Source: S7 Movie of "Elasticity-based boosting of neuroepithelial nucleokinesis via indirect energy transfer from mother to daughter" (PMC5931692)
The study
The authors use live imaging, mechanical experiments and simulations on the embryonic mouse cerebral wall to ask how neural progenitor cells, which span the wall and divide at its apical surface, coordinate the movements of their nuclei.

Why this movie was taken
It is part of the basic description of how the apical surface behaves while cells divide there. A cerebral wall from a ZO1-EGFP transgenic mouse embryo (embryonic day 13) was cultured and imaged en face, every 3 min with 0.5 µm z steps. No drug or laser treatment is mentioned. What is shown is a computer reconstruction, not raw fluorescence: green lines are the extracted outlines of individual cell apices (ZO1-EGFP marks cell borders at the apical surface); red lines are the normal vector of each apex, showing which way it faces. Single panel; the rendered sheet is seen edge-on in the first frame and obliquely in the last, so the viewing angle differs. A printed clock reads 54 min in the last frame. No scale bar is visible in the frames supplied.

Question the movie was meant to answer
How does the orientation of individual cell apices behave over time?

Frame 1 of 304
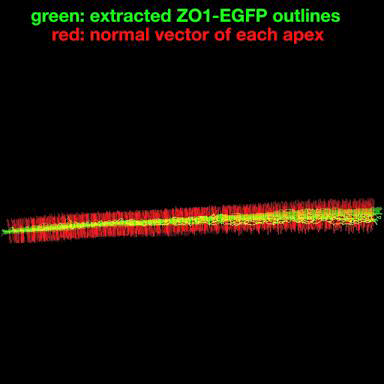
The apical surface of the embryonic cerebral wall is a mosaic of small endfeet belonging to neural progenitor cells, each of which spans the wall as a thin, elongated cell. Junctions containing ZO1, a scaffold linked to the actomyosin cortex, join neighbouring endfeet into a continuous sheet facing the ventricle. From other work, nuclei travel to this surface to divide and then leave basally, so cell bodies repeatedly crowd beneath it while the junctional network must hold together. The movie asks whether that traffic, and the forces from rounding and departing cells, tip individual apices or whether the sheet keeps them aligned.

At the start the surface is nearly flat: seen edge-on, the ZO1 outlines collapse into a thin, gently sloping band, and the apex normals stand almost parallel, roughly perpendicular to it. Neighbouring apices therefore face much the same way, with only slight scatter and a few outlines straying from the band; no pit or bulge is evident. The band's broadening toward one end may be mild curvature or simply the viewing angle. Such flatness probably reflects lateral tension balanced across the junctions, though one time point cannot show forces. Nuclei and cell bodies are not rendered, so mitoses cannot be identified here.

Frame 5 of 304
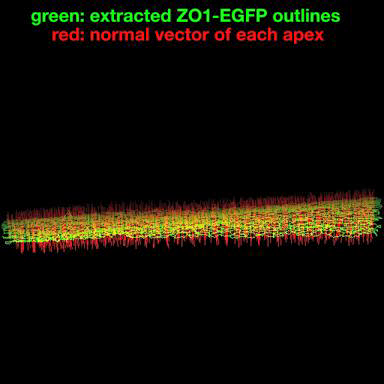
The apical sheet has not visibly changed: the same flat mosaic of progenitor endfeet is being turned toward the viewer. The whole band widens smoothly and together, as a rotating view would produce, whereas bulging or buckling would deform one region against its neighbours. With only about 19 time points expected in 54 min at 3-min sampling, these few frames probably span little or no biological time.

The tilt does strengthen the case for alignment. ZO1-outlined apices now begin to separate into a continuous mesh, and their normals still stand nearly parallel along both the near and far margins, so the shared facing extends across the sheet's depth as well as its length. The end that looked broader at the start keeps its lead as both ends open, which suggests a slight twist or bend of the cultured wall, although perspective could contribute. The normals project on both sides of the sheet, so they report each apex's tilt but do not by themselves distinguish the ventricular side from the basal side.

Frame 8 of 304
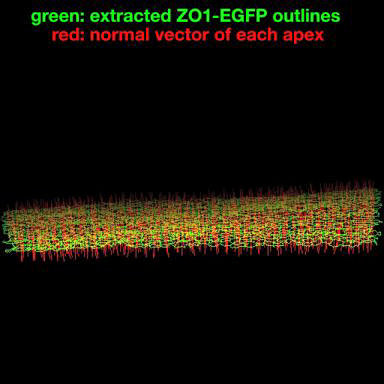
The progenitor endfeet show no visible rearrangement: the sheet is still being rotated into view. It opens steadily and evenly, and the small irregularities along its near margin keep their places, as they would in a rigid sheet seen from a changing angle. There is no sign here of apices constricting, expanding or changing neighbours.

The new angle begins to show individual endfeet. Along the near margin the ZO1 outlines resolve into small closed polygons that share borders, which supports a continuous junctional network. The normals at both margins remain close to parallel, with only modest scatter, and no local group splays outward or converges as it would around a bulge or pit. Thin outline segments running along the normals inside the sheet may mark junctions at slightly different heights, or may come from extraction at 0.5 µm z steps. Whether this alignment persists while cells divide beneath still awaits later time points.

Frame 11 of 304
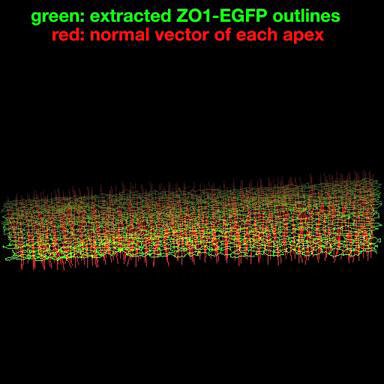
The progenitor apices still show no rearrangement. The sheet opens evenly as the view turns, and the shallow arch in its near margin keeps its place and shape, so these frames probably still show a single time point.

The wider view brings more of the interior into sight. ZO1 outlines now separate into small endfeet well behind the near margin, with no obvious gap in the junctional mesh. The normals remain nearly parallel, including those beside the arch, where a real bulge or pit should make them fan out or converge. The arch is therefore more likely the irregular edge of the reconstructed area, following whole cell outlines, than a local deformation of the tissue. Small tilts of single apices within the crowded interior could still be hidden, and this alignment says nothing yet about stability during divisions.

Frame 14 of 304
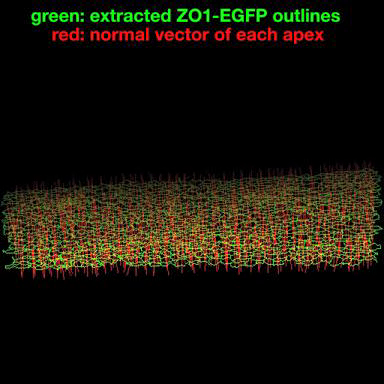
The progenitor apices still show no constriction, neighbour exchange or change of facing. The whole sheet opens together as the view turns, so these frames probably still show one time point.

The more open view shows that endfeet differ in size: larger polygons now stand out among smaller ones in the interior, within a mesh that remains continuous. Such variety probably reflects differences in junctional tension and cell-cycle stage, but outlines alone cannot identify dividing cells. A denser patch of outlines toward the far margin keeps its place; it could be a cluster of small endfeet or a slight local slope that foreshortens them. Normals there stay close to parallel with their neighbours, so any slope is small.

I put the arch down to an irregular edge too confidently: an in-plane notch should deepen as the sheet opens, yet it does not clearly do so, and a gentle undulation of the surface remains possible.

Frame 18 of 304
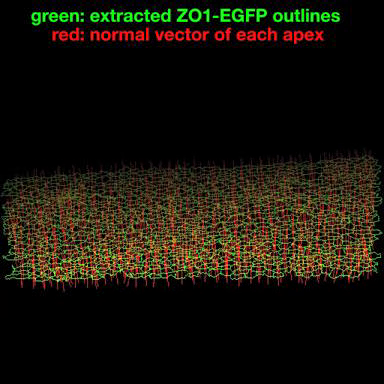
The progenitor apices still hold their arrangement and facing. The sheet opens steadily and as a whole, and recognisable larger endfeet stay beside the same neighbours, so this is probably still one time point seen from a new angle, not a sign that the tissue is stable over time.

More endfeet now separate in the interior, and the ZO1 mesh remains continuous around both large and small ones, with no obvious tear or deep pit. Most normals still run parallel, but a few beside the small indentation in the near margin lean slightly away from their neighbours. Those apices may be tipped a little by a shallow undulation, or their fitted normals may be less certain because they lie at the edge of the reconstruction. The dense patch toward the far margin stays compact as its surroundings open, which fits a cluster of small endfeet, but a slight slope is not excluded. Any tilting is therefore small and local, and its link to cell division cannot be tested here.

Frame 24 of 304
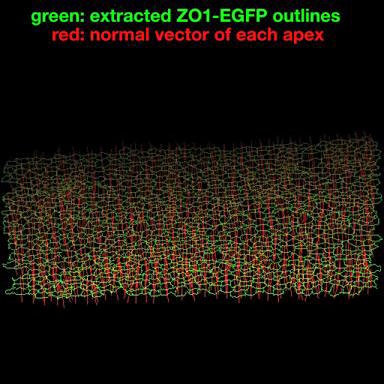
The progenitor endfeet keep their arrangement and facing. The mesh opens as one piece, and recognisable large endfeet and the marginal indentation stay beside the same neighbours, so this is still most likely one time point being turned toward us.

With less foreshortening, many ZO1 outlines now resolve into closed polygons across most of the sheet's depth. Large endfeet lie singly or in small groups among smaller ones, with junctions continuous around them. Some could belong to cells near mitosis, whose bodies round up close to this surface in other work, but apex size alone cannot show that. Normals within the interior run nearly parallel beside large and small endfeet alike, so apex size has no obvious effect on facing here.

The dense patch toward the far margin opens less than its surroundings, which favours crowded small endfeet, although a local slope or tangled outline extraction remains possible. The few leaning normals are still mainly near the near margin, where fits may be least reliable.

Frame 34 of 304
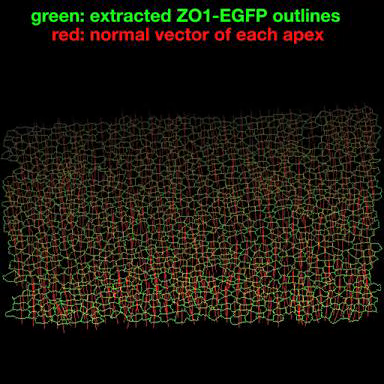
The progenitor endfeet keep their neighbours and facing while the view continues to turn, so this is still probably one time point and says nothing yet about stability.

Seen from less of a slant, most endfeet resolve into closed polygons of varied size, the irregular, tightly packed mosaic expected where many thin cells share a junctional sheet. Most normals remain close to parallel, but a small group near one end of the near margin fans out among crowded, small outlines. Because neighbouring apices there lean together in a graded way, a shallow local dip or bump is plausible, perhaps from a cell body pressing beneath; poor fits to small, tangled outlines could give the same pattern.

A bare patch near the far margin is much larger than the surrounding endfeet. It is probably one or two unusually large apices, although a faint or untraced outline inside it is possible; a tear is unlikely, since the surrounding mesh shows no recoil.

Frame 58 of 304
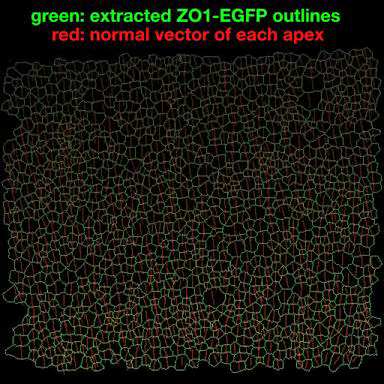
The progenitor endfeet keep the same neighbours, relative sizes and facing while the sheet turns to within about 30° of face-on, so this is still probably one time point. The normals shorten together across the sheet, as near-parallel vectors should when they swing toward the viewer. Small differences in lean remain, notably along the near margin, where perspective and edge fits could contribute.

Seen with little foreshortening, the endfeet form an irregular polygonal mosaic. A conspicuously large, rounded apex in the nearer part of the sheet has a normal close to those around it, so even this outlier is not strongly tipped. It could overlie a rounded mitotic cell, but nothing rendered here shows that. The dense patch still consists of small outlines, favouring crowded endfeet over a slope.

The bare patch near the far margin now appears to be divided by an outline and to contain normals, so it is more likely a pair of unusually large apices, or neighbours merged during extraction, than a gap in the junctional mesh.

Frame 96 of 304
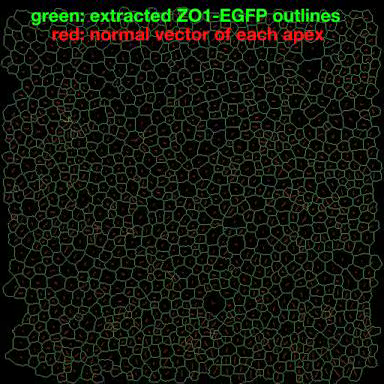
The progenitor endfeet keep the same neighbours and sizes as the view turns face-on, so this is still probably one time point. This angle is the most sensitive test of facing so far: an apex squarely facing the viewer reduces its normal to a dot, and any tilt leaves a dash. Normals shrink to dots or short dashes nearly everywhere, so the sheet is close to flat, but the remaining dashes point in varied directions. A clear dash is typically only about a sixth as long as a normal seen side-on, which corresponds to a tilt near 10°. Individual apices are thus slightly tipped, a scatter that oblique views hid, perhaps because each cell is pushed or pulled a little differently by its neighbours and the bodies beneath.

Large and small endfeet show dashes of similar length, and the longest dashes belong to apices of ordinary size, often in small groups of neighbours. Apex size therefore still has no obvious effect on facing; local pushes shared by a few neighbours are a likelier source of tilt, although normals of the smallest outlines may be fitted less precisely.

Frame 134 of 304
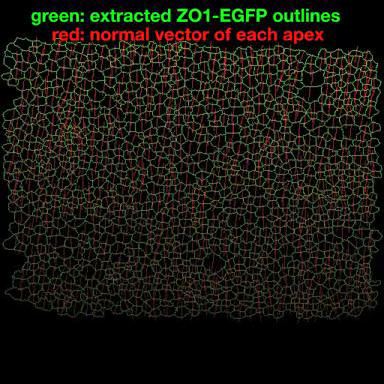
The progenitor endfeet keep their neighbours and relative sizes as the view passes face-on and tips the other way, so this is still probably one time point, with no sign of nuclear traffic acting on the sheet.

The reverse tilt shows how small the individual tips are. The short dashes that pointed in varied directions face-on lengthen together into nearly parallel lines, so a modest common tilt outweighs the scatter among apices. Their varied directions therefore reflect slight departures from a shared facing, as expected if junctions hold each endfoot close to the plane of its neighbours. The unusually large apices near one margin now look like two adjoining compartments, at least one with a normal aligned with its surroundings, which further weakens the idea of a tear.

Around the dense patch of small outlines, several normals lean away from the majority. A local slope there is again plausible, though imprecise fits to tiny, crowded apices could look the same.

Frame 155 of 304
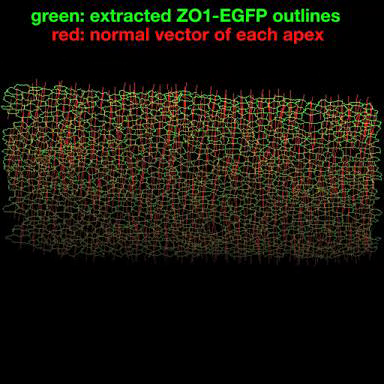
The progenitor endfeet keep their neighbours, and the whole mosaic foreshortens smoothly as the view tips further, so this is probably still one time point and tells us nothing about apices moving during divisions.

Seen from the opposite slant, the normals lengthen together and form an even, nearly parallel fringe beyond the nearer margin. That margin shows only gentle steps, with no deep pit or dome, which again fits junctions holding neighbouring endfeet close to a common plane. This angle mainly tests sideways lean, however; tips toward or away from the viewer largely change a normal's apparent length, so the fringe cannot rule out the small individual tilts seen face-on.

Around the dense patch of small outlines, several normals still lean away from the majority. Their persistence as the angle changes makes perspective a weaker explanation, leaving a slight local slope, perhaps from crowded cell bodies beneath, or imprecise fits to tiny apices.

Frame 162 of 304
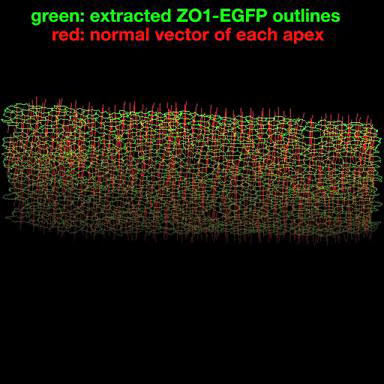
The progenitor endfeet show no movement of their own: they keep their neighbours, and the mosaic narrows evenly as the view tips toward edge-on, so this is probably still one time point and cannot show how apices respond to dividing cells.

The slant does offer one more check on facing. The unusually large apices near the closer margin flatten along with the small endfeet around them, as they should if they lie in nearly the same plane; a strongly tipped apex would narrow faster or slower than its surroundings. Large endfeet therefore seem to be held about as level as small ones, probably through their shared junctions. Along that margin the normals stay almost parallel across a gentle step beside a knot of small outlines, with only slight leaning, which favours a shallow undulation or an uneven edge over a real fold. Overlapping outlines now hide small tilts in the interior.

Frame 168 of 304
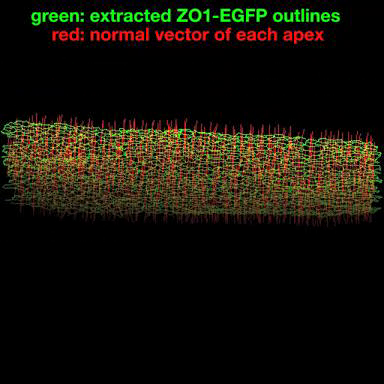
The progenitor endfeet still show no movement of their own. The sheet keeps tipping steadily toward edge-on, with its marginal landmarks in place, so this is probably still one time point.

The steeper slant is more sensitive to gentle relief, and my earlier description of even narrowing now needs qualifying. ZO1 outlines bunch into a narrow streak at the dense patch of small endfeet and along part of the far margin, while other areas stay more open. A region sloping slightly away should become edge-on first, so this modestly favours shallow undulation, perhaps from cell bodies packed unevenly beneath. Small apices crowd their outlines anyway, however, and perspective compresses the far side more.

Normals along the near margin remain almost parallel, even across the low rise at the knot of small outlines, where only a few lean. Any relief is therefore shallow, as expected if junctions spread local pushes and pulls across many neighbouring endfeet.

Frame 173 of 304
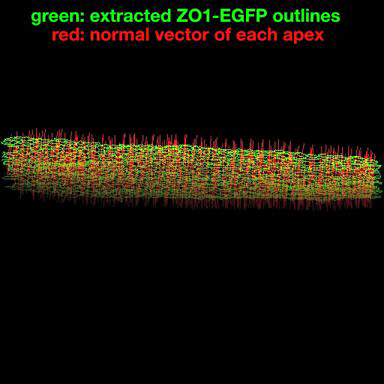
The progenitor endfeet show no movement of their own. The sheet loses roughly a third of its apparent depth smoothly and as one piece, so this is probably still one time point and the stability of apices during divisions remains untested.

The lower angle sharpens the test for relief, because true bumps should stand out more while irregularities within the plane flatten. The rise at the knot of small outlines along the near margin becomes slightly gentler, so my earlier reading of it as low relief now looks weaker; at least part of it is probably an uneven edge. The shallow step nearer one end persists, so a slight undulation remains plausible there. The streak at the dense patch of small endfeet also persists, but foreshortening now packs outlines together everywhere, making it less informative.

Normals at both margins stay nearly parallel, as expected if junctions keep neighbouring endfeet close to a shared plane.

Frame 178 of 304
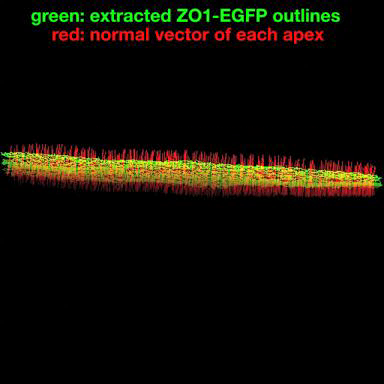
The progenitor endfeet still appear to be held in one shallow sheet, and nothing moves except the view, so this is probably still one time point. Near edge-on, the ZO1 mesh collapses into a band only a few percent of the sheet's length thick, and part of that is remaining tilt. Local pits or domes must therefore be small, as expected if junctions keep each endfoot level with its neighbours.

The step I thought might be an undulation softens as the angle falls, so at least part of it was probably an uneven edge. A broader bend remains: the far margin slopes over one half and levels over the other, and the band thins more at one end. That fits gentle curvature or twist of the whole cultured wall, though perspective could contribute. Longer normals along both margins stay nearly parallel, with only slight lean, showing no abrupt change of facing.

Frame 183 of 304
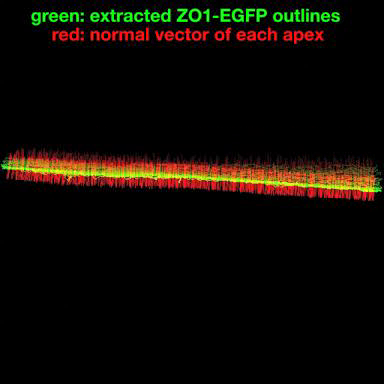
The progenitor endfeet hold their shared plane while the view passes through edge-on and starts to open onto the sheet's opposite face, so this is probably still one time point. At the thinnest moment the ZO1 mesh collapses to little more than a line over much of its length, with normals standing nearly parallel on both sides, the tightest limit so far on pits or domes across the sheet.

The collapse is not simultaneous: one end becomes edge-on and reopens before the middle and other end, and it is the same end that led when the rotation began. A perfectly flat sheet should collapse all at once, even in perspective, so a slight twist or bend of the cultured wall is likelier than perspective alone.

Two tiny groups of outlines stick out from the line on one side. They could be endfeet displaced by neighbours or by cell bodies beneath, but stray extracted outlines are at least as likely. Normals nearby show no clear fan, so any such displacement stays local.

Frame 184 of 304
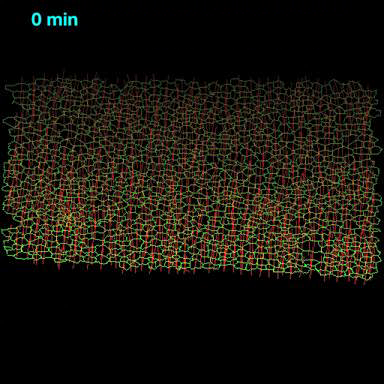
The progenitor endfeet have not suddenly tilted or spread: the abrupt opening of the sheet is a cut to a fixed-looking oblique view onto its opposite face, and the clock now reads 0 min. The mosaic matches the rotated one outline for outline over most of the sheet, which supports the earlier reading that the long rotation showed one time point, so this frame is the baseline for judging how apices behave over time.

At this baseline, ZO1 outlines form a continuous mosaic of large and small endfeet, and most normals run nearly parallel from near to far margin. The dense patch of small outlines and the unusually large apices near the closer margin both still appear, so the same tissue is being followed.

In cultured mouse cortical progenitors, breakdown of the nuclear envelope to anaphase takes about 20 to 30 min (PMC13482099), so 54 min should cover many rounding and dividing cells. If their forces tip endfeet, individual normals should swing away from neighbours between 3-min steps; if junctions and balanced tension resist, normals should stay aligned even as outlines change.

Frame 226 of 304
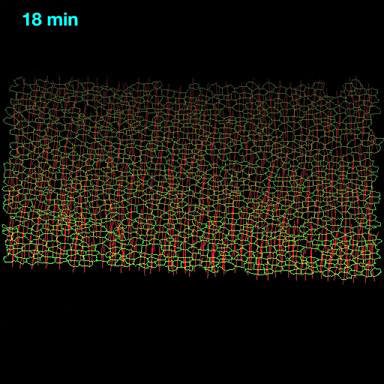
The progenitor endfeet now change with real time, yet the sheet keeps its common facing. Over 18 min many ZO1 outlines shift shape and size between 3-min steps, and the mosaic drifts steadily away from its starting pattern. The normals' typical lean meanwhile stays constant to within a degree, about half lie within some 5° of it, and no pit or dome develops. Junctional edges therefore seem to remodel mainly within the plane, as expected if tension shared between neighbours resists tipping. Some outline changes, especially the altered steps along the margins, probably reflect which edge cells were extracted.

The dense patch of small endfeet persists as one of the most crowded places near the closer margin. Its normals are somewhat more scattered than elsewhere until about 9 min, then much like those of other regions, so crowding outlasts any local tilt. Over the last few steps other small outlines gather nearer the close margin. Shifting pressure from cell bodies arriving or leaving beneath could explain both, though extraction error remains possible. The unusually large apices fluctuate in apparent size, but in most steps at least one stays about five times the median, without disruption around it, which further weakens the tear idea. Divisions themselves cannot be identified here.

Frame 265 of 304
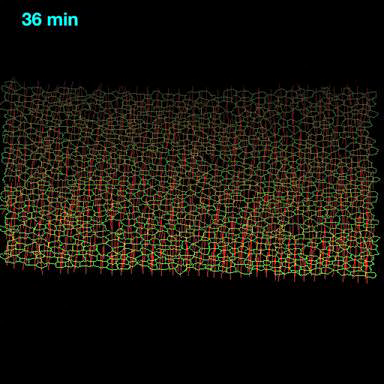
The progenitor endfeet keep remodelling within the plane while holding their shared facing. From 18 to 36 min many ZO1 outlines change size and shape between steps, yet normals stay nearly parallel, including around newly conspicuous large endfeet near the close margin, and no lasting pit or dome forms. Pushes from cell bodies below are therefore probably absorbed mainly by stretching and narrowing endfeet, with junctional tension limiting their tilt.

One region of the interior changes more than the rest. An outline-free patch there, about four times the median apex at 18 min, widens to about seven times by 33 to 36 min. An endfoot expanding as its cell divides is one explanation, and loss of a traced border between neighbours is another; its neighbours' normals stay close to the common direction, so the opening happens within the plane.

The knot of small endfeet a little behind the near margin keeps its place and remains among the most crowded regions, which favours real crowding over extraction error, but its normals are not consistently more scattered than elsewhere. A second knot closer to the margin is gone by 21 min, so it may have been a tracing error or a brief squeeze. Smoothing of the margin's steps probably reflects which edge cells were extracted. Divisions remain unidentifiable.

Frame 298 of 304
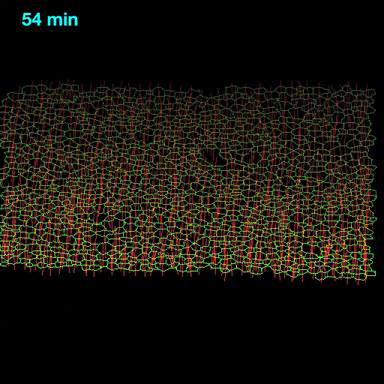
The progenitor endfeet keep reshaping within the plane while their shared facing holds, so alignment now spans the full 54 min. Many ZO1 outlines change between 3-min steps, yet normals stay nearly parallel, with no trend in their typical lean or spread, and no pit or dome grows. With mitosis known to recur at this surface, junctional tension probably limits how far local pushes tip each endfoot, although divisions are not rendered and this view can miss tilts toward or away from the viewer.

The open patch in the interior keeps its place but enlarges unevenly, reaching about nine to ten times the median apex by 42 to 45 min and again at 54 min. Normals on either side still point within a few degrees of the common direction, so the surface opens sideways without tipping. In another recording of this tissue, the apex of a labelled progenitor widens conspicuously as its chromosomes separate, so a dividing or just-divided cell is a reasonable guess; neighbours whose shared border was not traced remain possible, and a tear is less likely.

The knot of small endfeet behind the near margin loosens only slightly and is still among the most crowded places at 54 min. Its normals are scattered in some steps and aligned in others, so crowding there does not produce a lasting tilt.

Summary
Neural progenitor cells span the cerebral wall, and their endfeet are joined at the ventricular surface by ZO1-containing junctions. The opening rotation (frames 1 to 183) shows one time point, because its outlines match the 0 min mesh. The endfeet formed a continuous, nearly flat mosaic of varied sizes that collapsed to a thin band edge-on, with slight bend or twist. Apex normals stood nearly parallel; face-on, individual apices showed small tilts, typically near 10° where a dash is clear and unrelated to apex size.

From 0 to 54 min (frames 184 to 303), many endfeet changed shape and size between steps, while most normals kept their common direction and no pit or dome grew. A knot of small endfeet stayed crowded throughout, loosening only slightly. One open patch in the interior widened from about four to about ten times the median apex without tipping its neighbours.

In other work, nuclei reach this surface to divide and then leave, and the apical surface is under actomyosin-dependent tangential tension (PMC5122735). That tension probably spreads the resulting pushes among neighbours, so endfeet deform mainly within the plane. Neither forces nor nuclei are shown, so this mechanism is inferred here.

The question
Individual apices keep facing nearly the same way over 54 min although the outlines remodel. In the timed view the typical lean of the normals stays constant to within about a degree, and only about a tenth of the traced normal signal departs from it by more than 20° at any step, with no trend. Departures are small and local. The movie answers the question partly. Alignment across the sheet is clear at 0 min from edge-on and face-on views (frames 1, 96, 134, 178 and 183), and its persistence is visible in frames 184, 226, 265 and 298. The timed part uses one oblique view, however, so tilts toward or away from the viewer could be missed, and single apices were not followed. The clock shows 15 min for two different meshes, so later times may be one step short. Because divisions are not rendered, the movie cannot show that apices stay level specifically during mitosis; a companion recording in which a labelled progenitor divides above a ZO1 sheet that looks level from the side points the same way, for one cell.

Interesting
1. The open interior patch enlarges over about half an hour while surrounding normals stay aligned. It may be an endfoot expanding around division, as in the companion recording, or neighbours whose border was not traced. Confidence is high that it widens, low about its identity. Raw ZO1-EGFP with a chromatin label at this site would separate these.

2. Conspicuously large endfeet sit level among small ones. Size alone does not identify mitosis: the companion recording shows an apex widening at anaphase, whereas mitotic apices are smaller than others in the mouse posterior neuropore (PMC10570144). Confidence is high that large outlines exist, low about their identity. Tracking apex area and tilt through division would test this.

3. The knot of small endfeet stays crowded for the whole recording, but its normals are scattered only in some steps. Crowding therefore need not tilt apices lastingly. Confidence is moderate for crowding and low for its cause. Imaging nuclei and membranes beneath it, and re-fitting normals with error estimates, would help.

4. Endfeet reshape within the plane with little visible tilting, which suggests that the sheet resists tipping more than area change. Confidence is moderate for the pattern and low for tension as its cause. Correlating each apex's area change with its three-dimensional angle, then cutting junctions by laser or inhibiting myosin, would test whether tension keeps apices level.

